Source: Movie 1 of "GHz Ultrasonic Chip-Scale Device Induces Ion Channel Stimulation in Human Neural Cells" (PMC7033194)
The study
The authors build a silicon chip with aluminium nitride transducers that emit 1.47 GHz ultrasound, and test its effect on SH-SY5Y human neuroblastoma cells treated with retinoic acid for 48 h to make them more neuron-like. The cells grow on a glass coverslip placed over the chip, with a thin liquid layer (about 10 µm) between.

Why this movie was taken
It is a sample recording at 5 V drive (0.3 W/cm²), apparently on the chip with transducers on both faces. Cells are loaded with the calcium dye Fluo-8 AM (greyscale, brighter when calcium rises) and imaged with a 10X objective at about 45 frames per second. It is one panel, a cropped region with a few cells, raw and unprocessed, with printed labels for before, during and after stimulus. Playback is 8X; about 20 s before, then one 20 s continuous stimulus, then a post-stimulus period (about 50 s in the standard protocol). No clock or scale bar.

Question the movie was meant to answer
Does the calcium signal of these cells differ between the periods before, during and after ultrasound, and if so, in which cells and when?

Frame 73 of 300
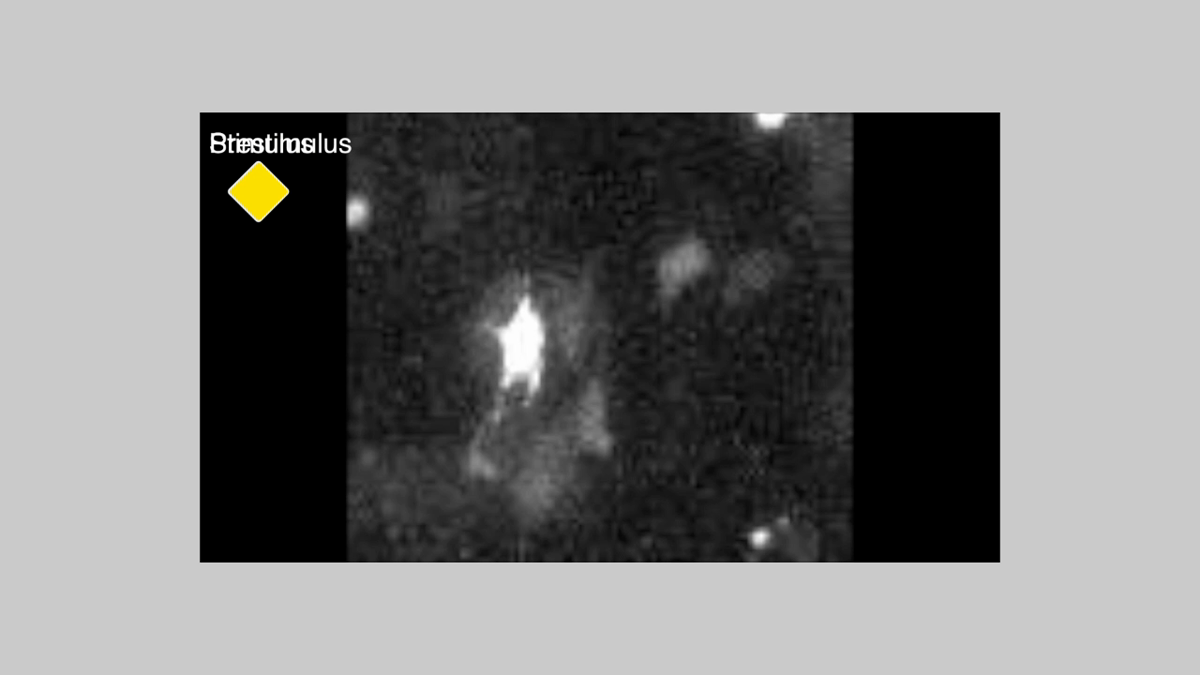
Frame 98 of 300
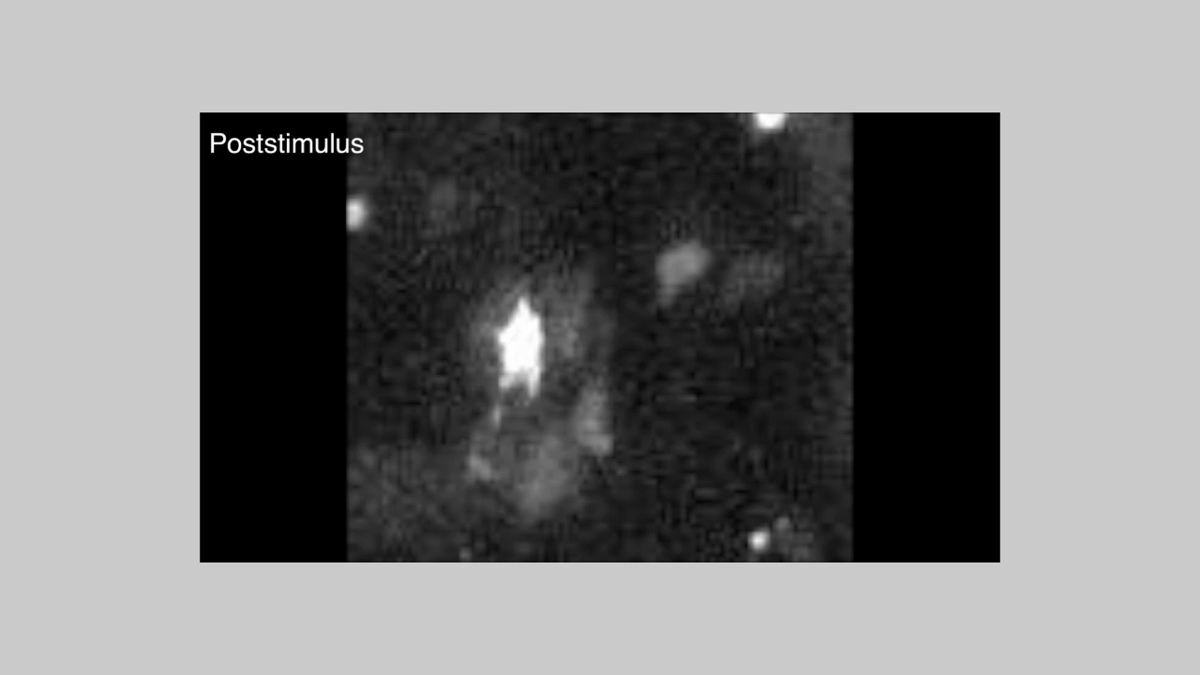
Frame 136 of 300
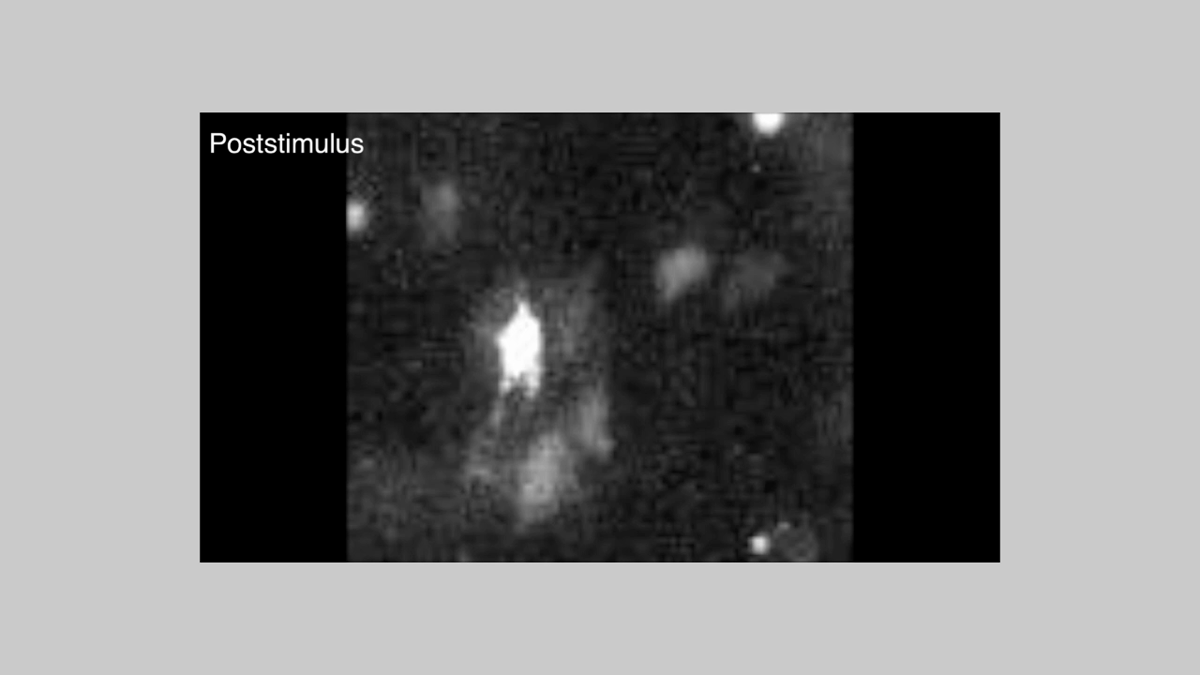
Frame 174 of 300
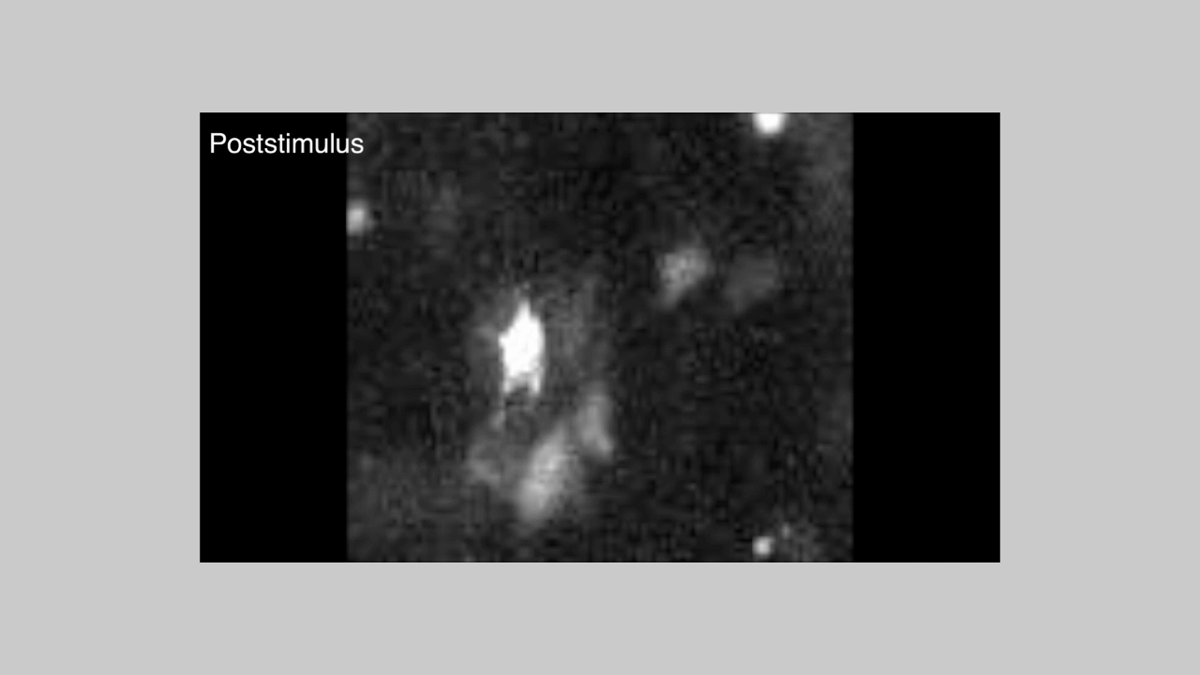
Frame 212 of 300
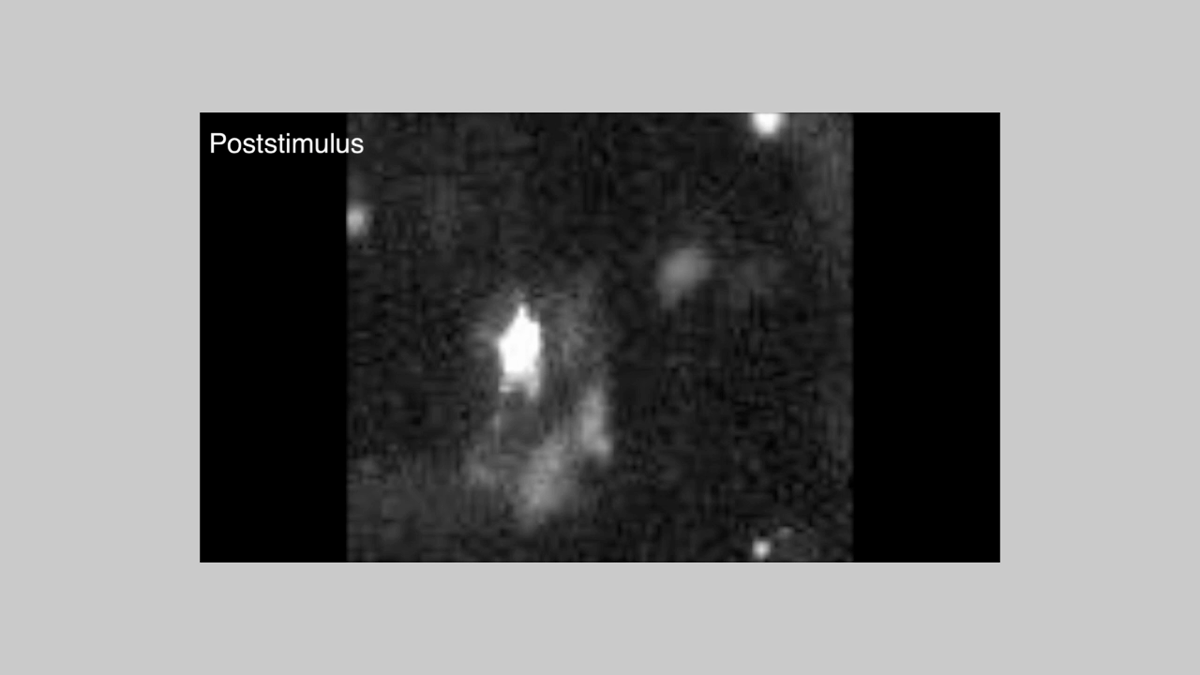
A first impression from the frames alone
Two non-touching cells begin calcium rises almost together, seconds after the marker appears and not at its onset. The frames show both cells near baseline at frame 98-103. The isolated cell is clearly brighter by frame 112, and the lowest cell climbs through frames 112-154. The notes place both onsets near frames 105-108, roughly 9 s after the marker appeared if the baseline is 20 s. The separate pair and the background do not rise. It is established that directly gated channels open within milliseconds to seconds, so a multi-second latency suggests accumulation: warming, streaming, slow store loading or a released messenger such as ATP. That link is inference. With only two cells, chance coincidence of spontaneous events remains possible.

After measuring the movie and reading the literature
Two cells brighten seconds after ultrasound label appears
Two separate cells in one recording brighten about ten seconds after the ultrasound label appears, but their main rises are about seven seconds apart, the label does not give the true on and off times, and the paper itself plots one of these cells and describes such late responses.

What could not be tested comes first: there is no sham, no repeat on this field, no true RF time stamp and no blocker for this pair. The cause is therefore open, and everything below concerns 2 cells in 1 movie.

Seen: after the stimulus label appears, two cells that do not touch brighten, while the separate pair and empty areas do not. Tracking shows steady drift without a jump at that moment, and I found no clear codec rhythm.

'Almost together' is only half right. The isolated cell jumps, reaching half height near frame 111, pauses, and rises again. The lowest cell creeps up and climbs steeply only from about 128, half-way at 135. Across ROI and baseline choices the lowest cell lags by 10, 20 and 24 frames at the 10, 25 and 50% levels, about 3 to 7 s. It also steps up slightly beside the marker onset, and the isolated cell was brighter early on, partly mixed with a field-wide shift.

Some evidence goes against independence: the steepest moments of both cells coincide at frames 109/108 and 133/133, the second clearly. But the overall slope correlation is no better than shifted copies give (28%), and with four random events some pair falls within 8 frames in 38% of draws.

The clock matters most. The paper's Fig 5 trace matches this lowest cell at up to r = 0.999, giving about 0.29-0.30 s per frame, with some slack in the offset. The delay from marker to first foot is about 10 s, close to the reader's estimate. Yet the marker lasts about 7.5 s against a stated 20 s, and its length differs between movies. If ultrasound ran 10-30 s on the figure's axis, both cells begin just after it ended; if about 20-40 s, both begin during it. No mechanism should be drawn from this latency.

Late, scattered responses are already in the source paper: Figs 6, 8, 9 and 10 show them and the text discusses build-up and slow transients. Late rises recur in 2 of 3 other movies, not in the clear gentamicin cells, and one cell starts before its marker; the authors chose these crops. Near-together rises of non-touching cells recur in 0 of 3.

My best reading, about 60%, is two slow transients falling in one broad window. A shared drive or messenger stays possible. The nearest opened outside paper reports delays near 200 ms. The useful caution is that the printed marker should not be used for latency; by eye only, Fig 5's insets also look like the neighbouring cell.

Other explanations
Shared ultrasound drive with slow build-up (the paper's view): 22%. For: gentamicin and 0.013 W/cm2 groups stay near 1 in Fig 7 and Table 1; Fig 10 gentamicin traces flat. Against: latencies in this crop spread from about frame 106 to 229; no sham found in what I read.
Released messenger such as ATP: 12%. For: the isolated cell's second rise and the lowest cell's steep phase share a slope maximum at frame 133. Against: the areas sampled near the isolated cell and between them, the pair and the right cell do not join at 106-111 or 130-136. Untested.
Warming: under 3%. Fig 11 and text: about 0.03 C at higher intensity, not significant; measured by the authors, not in this movie.
Motion, focus or codec artefact as the whole rise: under 3%.
Response to RF ending: cannot be assessed; RF-off may be near frame 98 or near 131.

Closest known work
Nearest, opened: PMC7033194 (source): one of the two cells is very probably plotted in Fig 5, and late transients are described; left as new is only that a second, non-touching cell rises near it in time, 2 cells in 1 movie.
Opened in passages: PMC8789820: ultrasound in cultured cortical neurons, calcium build-up about 200 ms, maximum about 1.7 s; same idea of delay, but far shorter and with repeated stimuli and blockers.
Not opened, openings only: PMC7804118 (streaming shear, Piezo1); PMC7325310 (ultrasound, PANX1 in cancer cells); PMC5640625 (astrocyte calcium waves by ATP diffusion).

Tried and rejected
Drift or focus as cause; global brightening; codec period (weak at 24 frames). Finding RF on/off from image motion: the only jump, at frames 48-55, fits neither schedule clearly. First tracking script failed and was redone. Slope-coincidence test: suggestive by eye, not above shift null. Ratios with near-zero baselines in a check (neurite, small, gentamicin lowR) not used; raw values were. Searches found no direct match for spontaneous SH-SY5Y event rates or paired delayed GHz responses.

